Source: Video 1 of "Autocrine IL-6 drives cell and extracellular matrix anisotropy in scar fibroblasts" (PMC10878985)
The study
The authors grow primary human skin fibroblasts isolated from keloid scars (a fibrotic skin condition) and from normal dermis. They compare how the two kinds of cell arrange themselves and the extracellular matrix in 2-D culture, and test which signals and cell behaviours are involved.

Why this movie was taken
It is part of the comparison of cell movement in crowded cultures. Cells were plated at high density and imaged live overnight. There are two panels: normal dermal fibroblasts (NDF) on the left and keloid dermal fibroblasts (KDF) on the right. No drug treatment is mentioned for this movie. Grey is a transmitted-light view of the cells; magenta marks the nuclei, which were tracked. Multicoloured lines are drawn over the later images and appear to be the nuclear tracks; their colour code is not stated. The printed clock is hours:minutes and runs from 00:00 to 16:40 over 101 frames, so about 10 min per frame. No scale bar is shown.

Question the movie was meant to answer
How do normal and keloid fibroblasts move in relation to their neighbours when the culture is crowded, and does this differ between the two?

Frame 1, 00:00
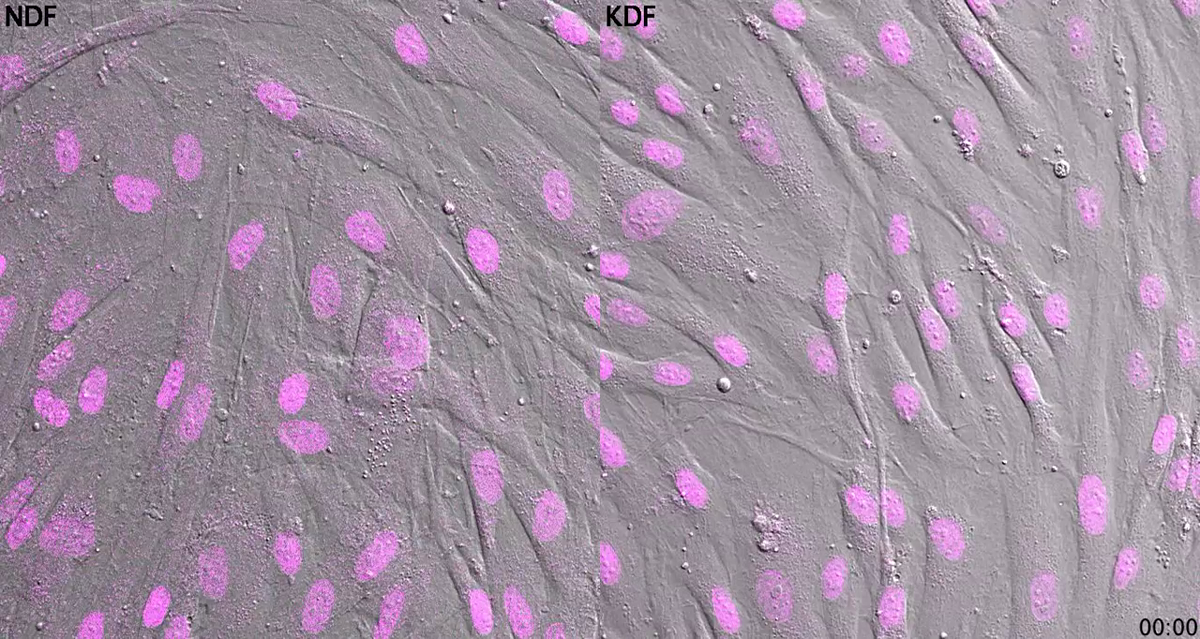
Dermal fibroblasts build and remodel the skin's collagen- and fibronectin-rich matrix. Each crawls by extending an actin-driven front, gripping the substrate through integrin adhesions and pulling its rear forward with actomyosin. In other fibroblast cultures, colliding cells may stall and turn away (contact inhibition of locomotion), glide alongside one another, or climb over or under. Repeated many times, these choices help decide whether a sheet aligns in parallel and, because cells and matrix guide each other, how fibres are laid down. Crowding forces such encounters, so following nuclei overnight tests whether keloid cells resolve them differently from normal ones.

Both cultures start as nearly continuous sheets with little bare substrate. The normal cells are mostly broad and thin, and their direction varies by region: an arcing bundle borders cells whose long edges run another way. Two nuclei nearly overlap, suggesting stacked cells or one binucleate cell. Many keloid cells look more spindle-shaped, with thicker ridged bodies running obliquely in loose parallel, turning steeper toward one side. One slender keloid cell appears to lie across its neighbours, so layering probably exists already. Local alignment is therefore present in both, but a single frame cannot reveal speed, persistence or responses to contact.

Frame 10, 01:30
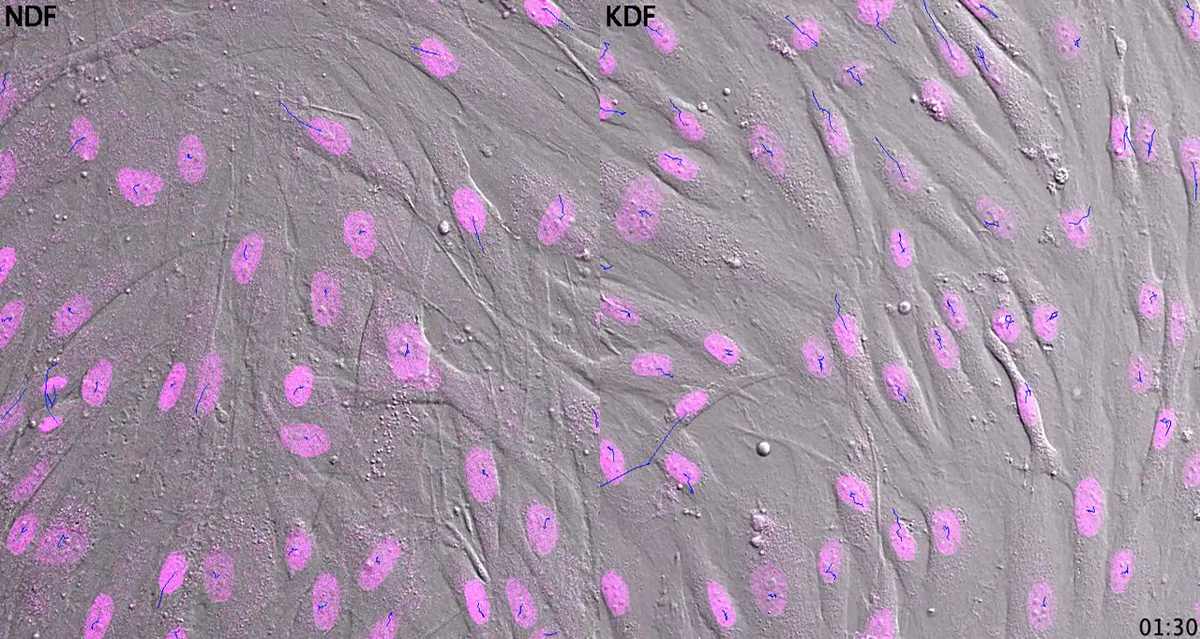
Movement in both cultures is mostly short range: over 90 minutes most nuclei have travelled less than half a nuclear length, probably because cells stay anchored and jostle as their actomyosin pulls on neighbours and matrix. The larger steps tend to follow cell bodies. One normal nucleus moves a little over one length beside the arcing bundle, and several oblique keloid cells advance or back up along their own axes, suggesting that existing alignment channels traffic.

A keloid cell is the exception. It enters after the start and pushes in until its nucleus lies between two neighbouring nuclei. There it nearly stops from about 00:40 to 01:00 while its nucleus bends, then swings onto a new heading and covers most of a length within ten minutes. Its whole path is roughly three nuclear lengths and cuts across the local alignment. The pause and change of heading beside neighbours resemble contact inhibition of locomotion, but squeezing through a gap or guidance by underlying matrix would look similar. One fast cell does not yet establish a keloid difference.

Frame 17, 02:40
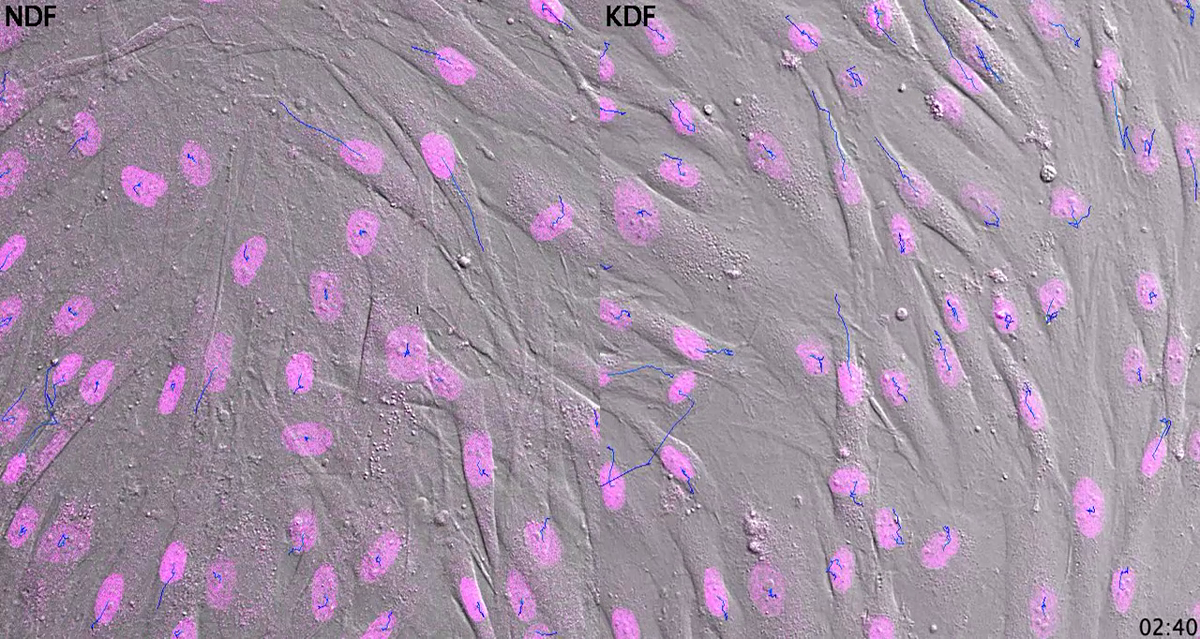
Cells in both sheets are now travelling along the local alignment, in both directions. Beside the normal bundle, one nucleus advances more than one length along its axis while a nearby one moves the opposite way, with no obvious halt. Several keloid nuclei similarly move down their oblique axes as one in the steeper region moves up by about one and a half lengths. Such shared axes without a shared heading probably reflect guidance by neighbours or matrix.

The fast keloid cell slows sharply. Its slender leading process shortens and is lost, while its nucleus veers less than a length. Meanwhile two neighbours move away, one almost leaving the field. Contact-triggered front collapse could explain this, but so could ordinary repolarization, so its burst past the two nuclei was not sustained.

Among the normal cells, a fainter nucleus slides out from overlap with a nearly stationary one, favouring stacked cells there, though nuclei separating inside one cell remain possible. Normal cells are also layered, then, and no clear keloid difference has emerged.

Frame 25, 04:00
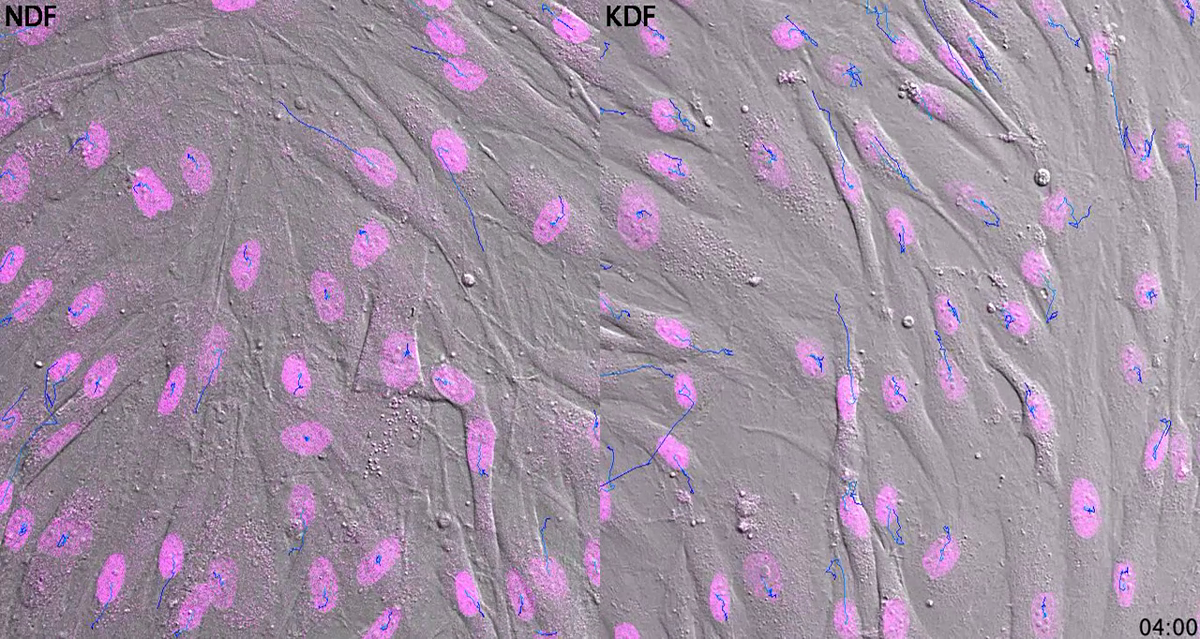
A file of keloid cells in the steeply aligned region is now streaming along one axis. The lowest moves down first, about one nuclear length, and the middle one follows later, while the upper one, earlier a long mover, nearly stops. The upper cell's nucleus and body narrow and thicken in relief, as if actomyosin is drawing its sides in. The lowest may clear space or tug on the next cell, but a shared matrix track could produce the same order.

Motion remains reversible: an oblique keloid cell retraces about one and a half lengths back up its axis, probably by switching which end protrudes. The formerly fast keloid cell stays within a fraction of a length.

Among normal cells, the nucleus that slid out of overlap is now clearly separate, in a thickened, narrow body, strengthening the case for stacked cells. Another cell enters and settles close against a neighbour above the bundle. Both cultures move in a guided, stop-and-go way, but a difference is emerging: over four hours a typical keloid nucleus has kept only about half of its path as net displacement, against about 0.7 for a normal one. Keloid motion is therefore less persistent, with similar net displacement.

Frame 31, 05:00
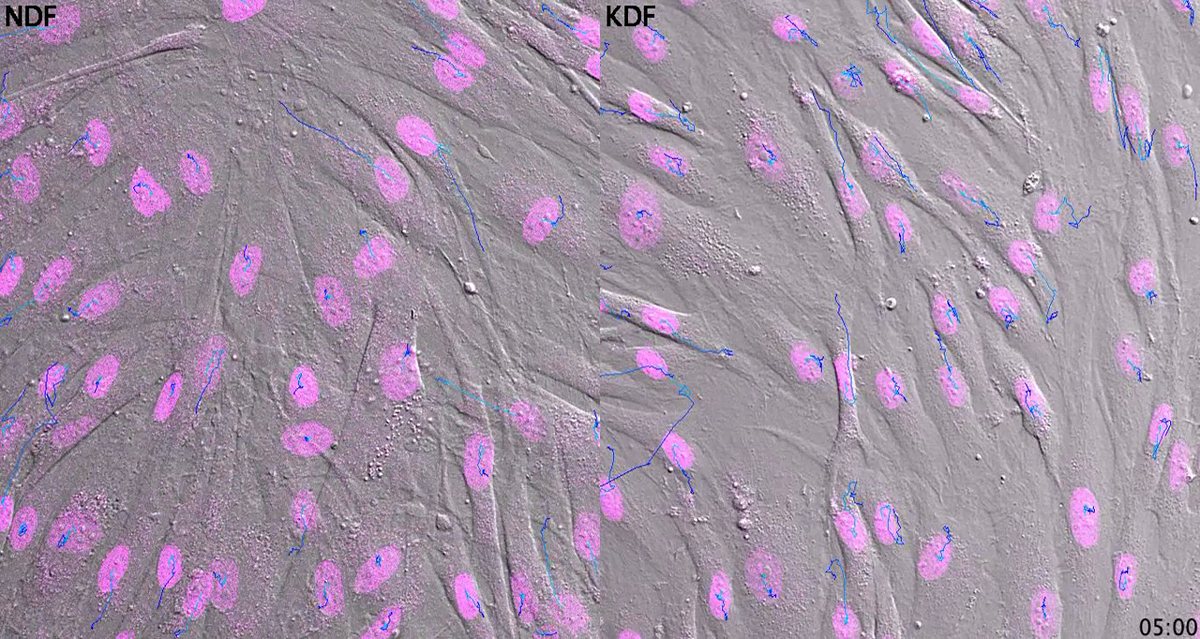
A normal fibroblast passes over or under a neighbour without stalling, so contact here doesn't reliably stop movement. The cell that emerged from an overlap advances more than one and a half nuclear lengths, cutting across the end of an elongated neighbour whose nucleus barely moves. Its nucleus then looks fainter and its body flatter, probably because it slipped past at another level and respread. Two other normal nuclei pass in opposite directions along the bundle, one turning with its curve.

Keloid cells mostly pass side by side, along their axes. Along the steep and oblique axes, pairs shift in opposite directions; one steep cell reverses upward by about a length until the two nuclei lie nearly side by side. The formerly fast cell restarts, but its nucleus rotates toward its neighbours' axis as it moves, suggesting guidance by them or shared matrix. The steep file has nearly stopped, and its narrow upper cell shifts back, so that streaming was transient. The clearest crossing so far is normal, and keloid nuclei continue to keep less of their path as net displacement.

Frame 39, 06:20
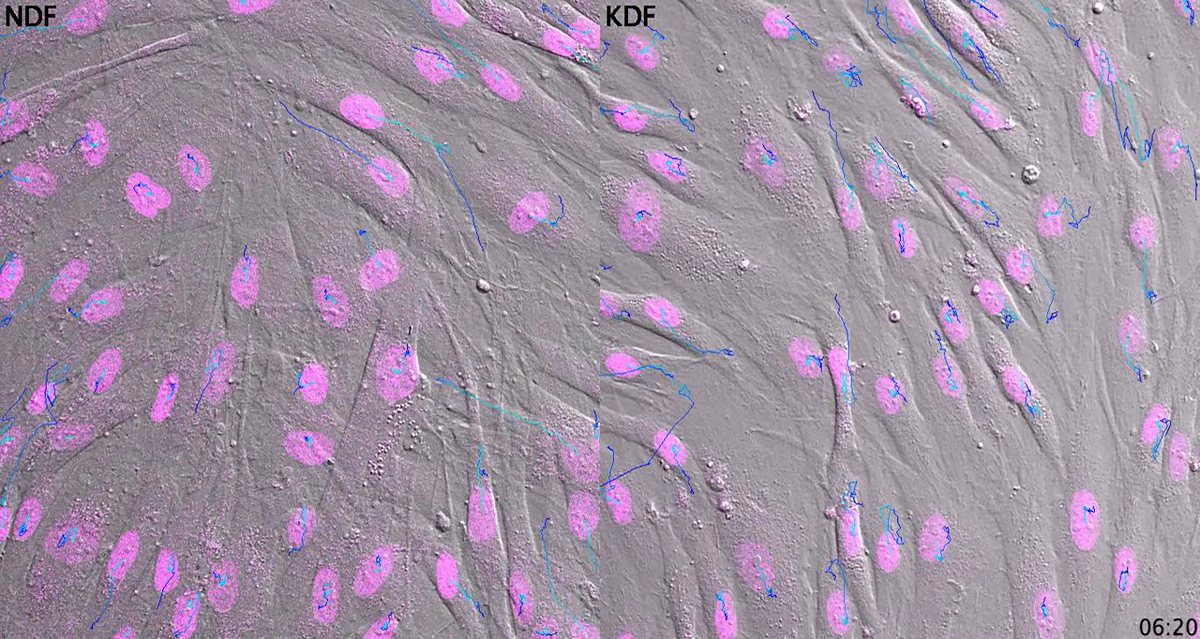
Fibroblasts in both sheets are resolving contacts by sliding past one another along the local axis, rather than by both cells turning back. Above the normal bundle, two nuclei that had settled close together separate by 05:40 and end about a length apart in opposite directions along the bundle's slant. The pairing was therefore temporary, and two independent cells are likelier than one binucleate cell. The steep keloid pair does the same: the reversing cell continues upward by more than a length while its neighbour slips down, so they exchange order. Weak cell-cell adhesion or partial layering could permit this, with neighbours or matrix setting the axis.

One normal nucleus advances over a length along the bundle, turning with its curve while its neighbour hardly moves. The cell that crossed its neighbour keeps its heading for more than another length, and the crossed neighbour then slides about a length away down its own axis. Another keloid nucleus climbs about one length, but the steep file stays nearly still. Motion is cell-by-cell in both sheets, yet normal movers tend to hold a heading while keloid cells more often double back.

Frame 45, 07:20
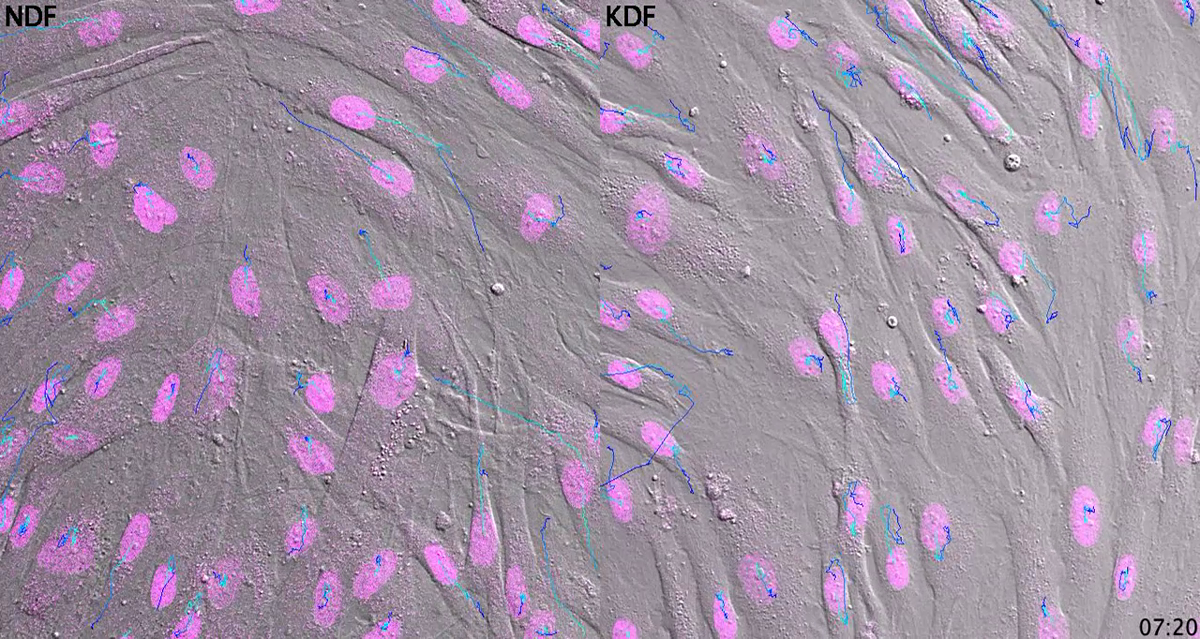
Two normal fibroblasts meet almost head-on near the field edge. The nucleus that earlier crossed its neighbour keeps advancing along its path as another comes the opposite way; their outlines abut by 06:30 and partly overlap at 06:40. From 06:50 the advancing nucleus is largely beyond the edge, while the oncoming one moves up into the same place and keeps the brightness and size of a single nucleus. The advancing cell has therefore probably brushed past and left view rather than settled into a stack. Neither visibly turned back. Near the upper bundle, another normal nucleus moves about half a length away from a close neighbour, along the bundle axis.

The keloid steep file has reversed. Its narrow upper cell climbs most of a nuclear length, while the middle and lowest nuclei rise about half a length. An adjacent cell slips downward, arguing against drift of the whole sheet. Switching of front and rear, rear contraction or tugging through neighbours and matrix could each contribute. The shared axis therefore persists while heading changes, and such back-and-forth leaves a typical keloid nucleus with about a third of its path as net displacement, against half for a normal one.

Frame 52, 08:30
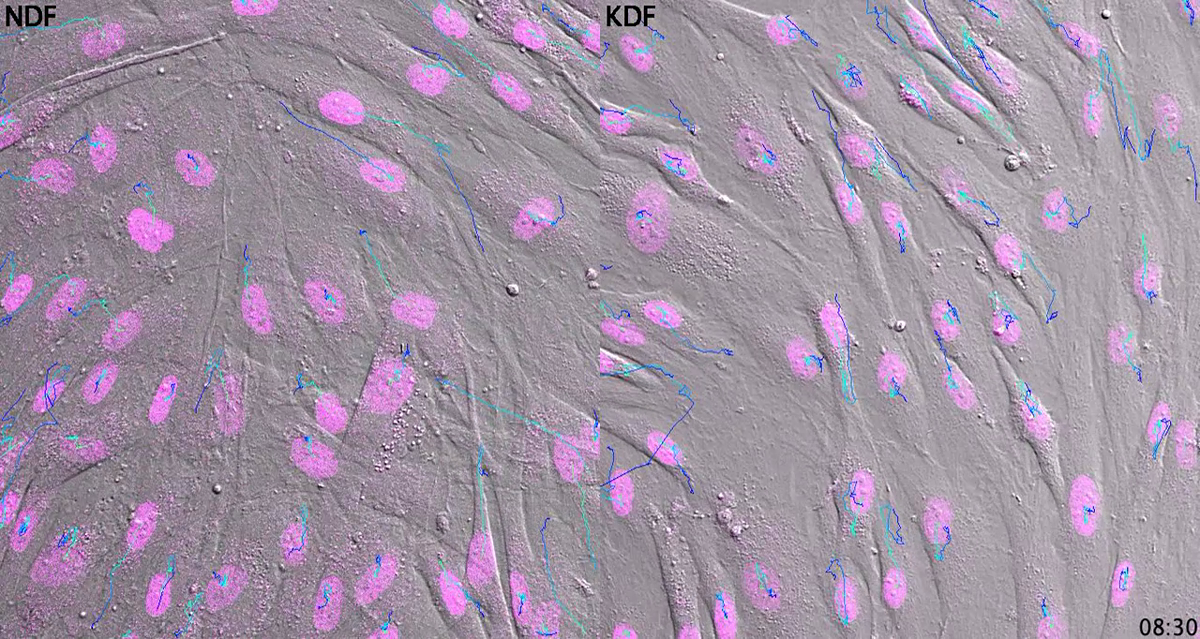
Motion is mostly slow over these 70 minutes, but the keloid cells still exchange places along shared oblique tracks. Near the top, one nucleus moves down by almost a length while a neighbour backs up by over half a length, with no lasting mutual stop. The steep file's climb fades: its upper nucleus barely moves, the middle one rises slightly and the lowest slips back. Elsewhere a steep-region keloid nucleus that had climbed comes back down by more than half a length. Such loose, reversible movement fits cells sharing a track better than sustained following, and a typical keloid nucleus has now kept under a quarter of its path as net displacement, against half for a normal one.

Several normal cells drift down the central region by about half a nuclear length. One faint nucleus becomes longer and narrower parallel to a nearby ridge, probably squeezed as it slides beneath or between cells. A two-lobed nuclear outline turns and travels as a unit, favouring one lobed nucleus or a binucleate cell there. At the field edge, the oncoming cell of the earlier encounter continues up for over half a length, and by about 08:20 its nucleus touches a third cell's nucleus straddling the edge.

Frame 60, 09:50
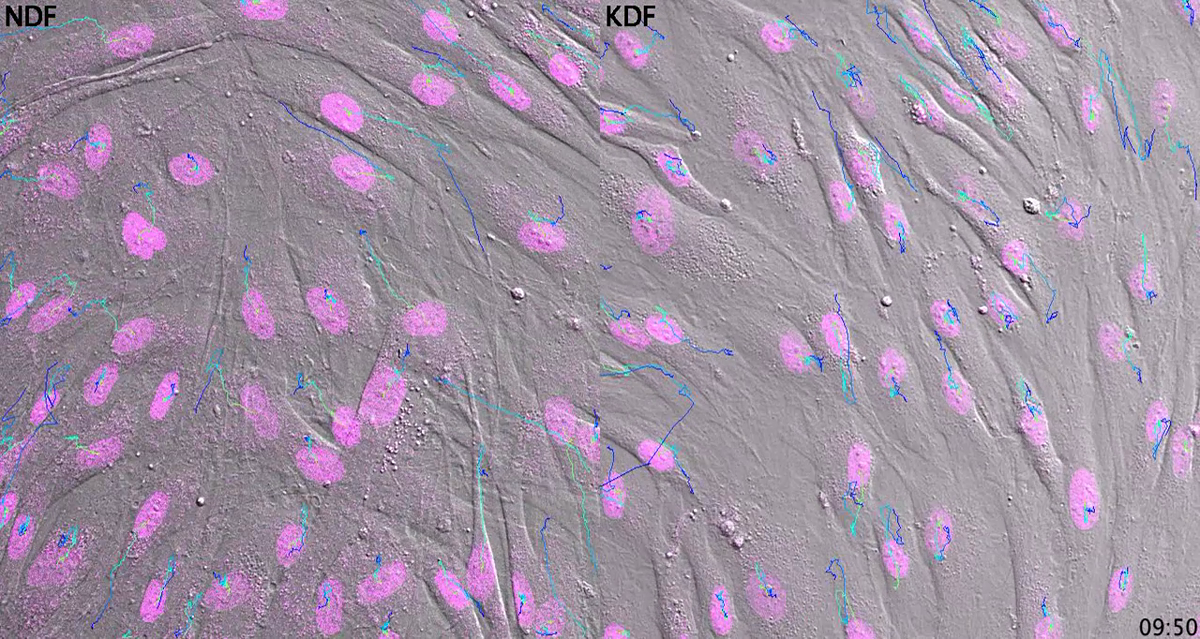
The squeezed normal nucleus is released, supporting confinement beside the ridge. It stays long and narrow until about 09:20, then tilts, slides sideways away from the ridge and looks broader by 09:50. It remains faint, so its cell probably still lies above or below others. Nearby, a smaller nucleus moves about half a length until it abuts a large one that shifts only slightly.

Normal cells can also reverse: one nucleus on the upper bundle that had moved up its axis now slides more than a length back down it, the longest normal move here, and another travels back along the bundle by over half a length. The matrix or neighbours therefore supply an axis while front-rear polarity can switch. At the field edge, a nucleus keeps climbing past the third cell with their outlines touching, so it passes at close quarters without stalling.

Among keloid cells, a steep-region cell narrows and thickens, probably by contracting, as its nucleus settles among close neighbours. Lower down, two nuclei rise by over half a length while an adjacent one descends, so passing traffic continues. Most nuclei in both cultures move little over these 80 minutes, and reversals remain commoner among keloid cells.

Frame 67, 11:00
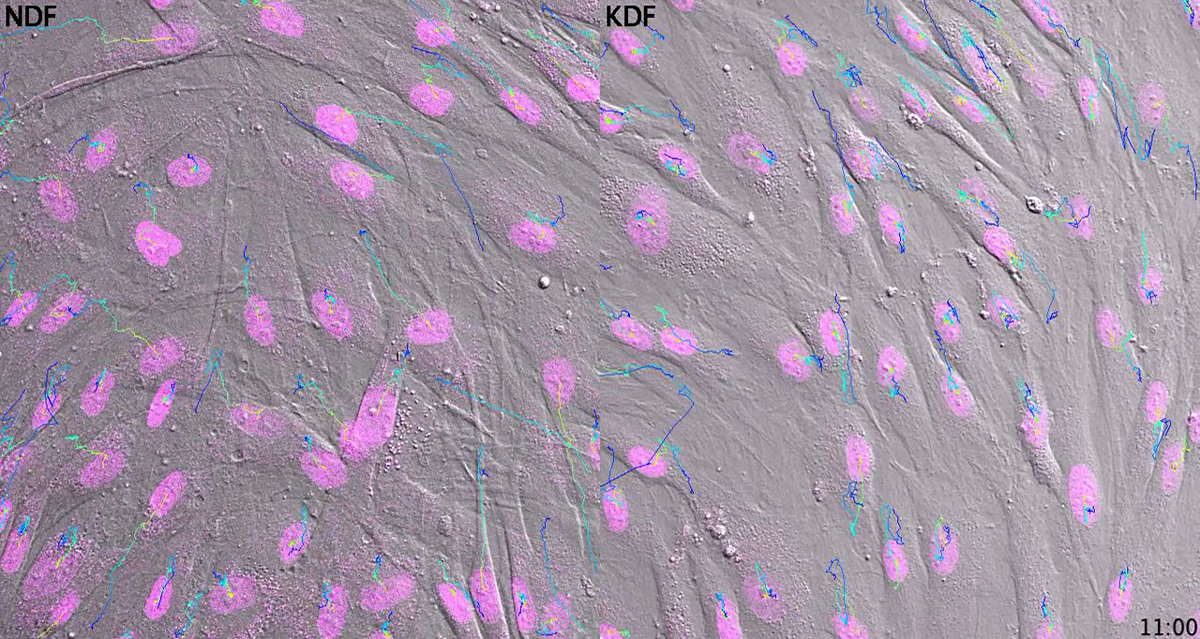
Cells in both sheets keep passing at close quarters, and a new normal overlap is now forming. The small nucleus that had come up against a large one shifts further toward it as the large one slides down along its own axis. They overlap by 10:50, and by 11:00 their outlines barely separate. Probably one cell is moving under or over the other; this is the same large cell from whose nucleus another emerged early on, so its broad, flat body may be easy to pass. Near the field edge, the climbing nucleus has drawn more than half a length clear of the third cell, completing that pass.

The released faint nucleus swings from steep to nearly crosswise, so leaving the ridge probably freed it to follow different forces. Another normal nucleus travels about one length along the arcing bundle.

Among keloid cells, two nuclei near the top swap order along the oblique axis, each moving roughly a length in opposite directions. The thickened steep-region cell flattens and its nucleus broadens, so its probable contraction was temporary and it has respread. Keloid passing thus stays along the shared axis, with less persistent travel than among normal cells.

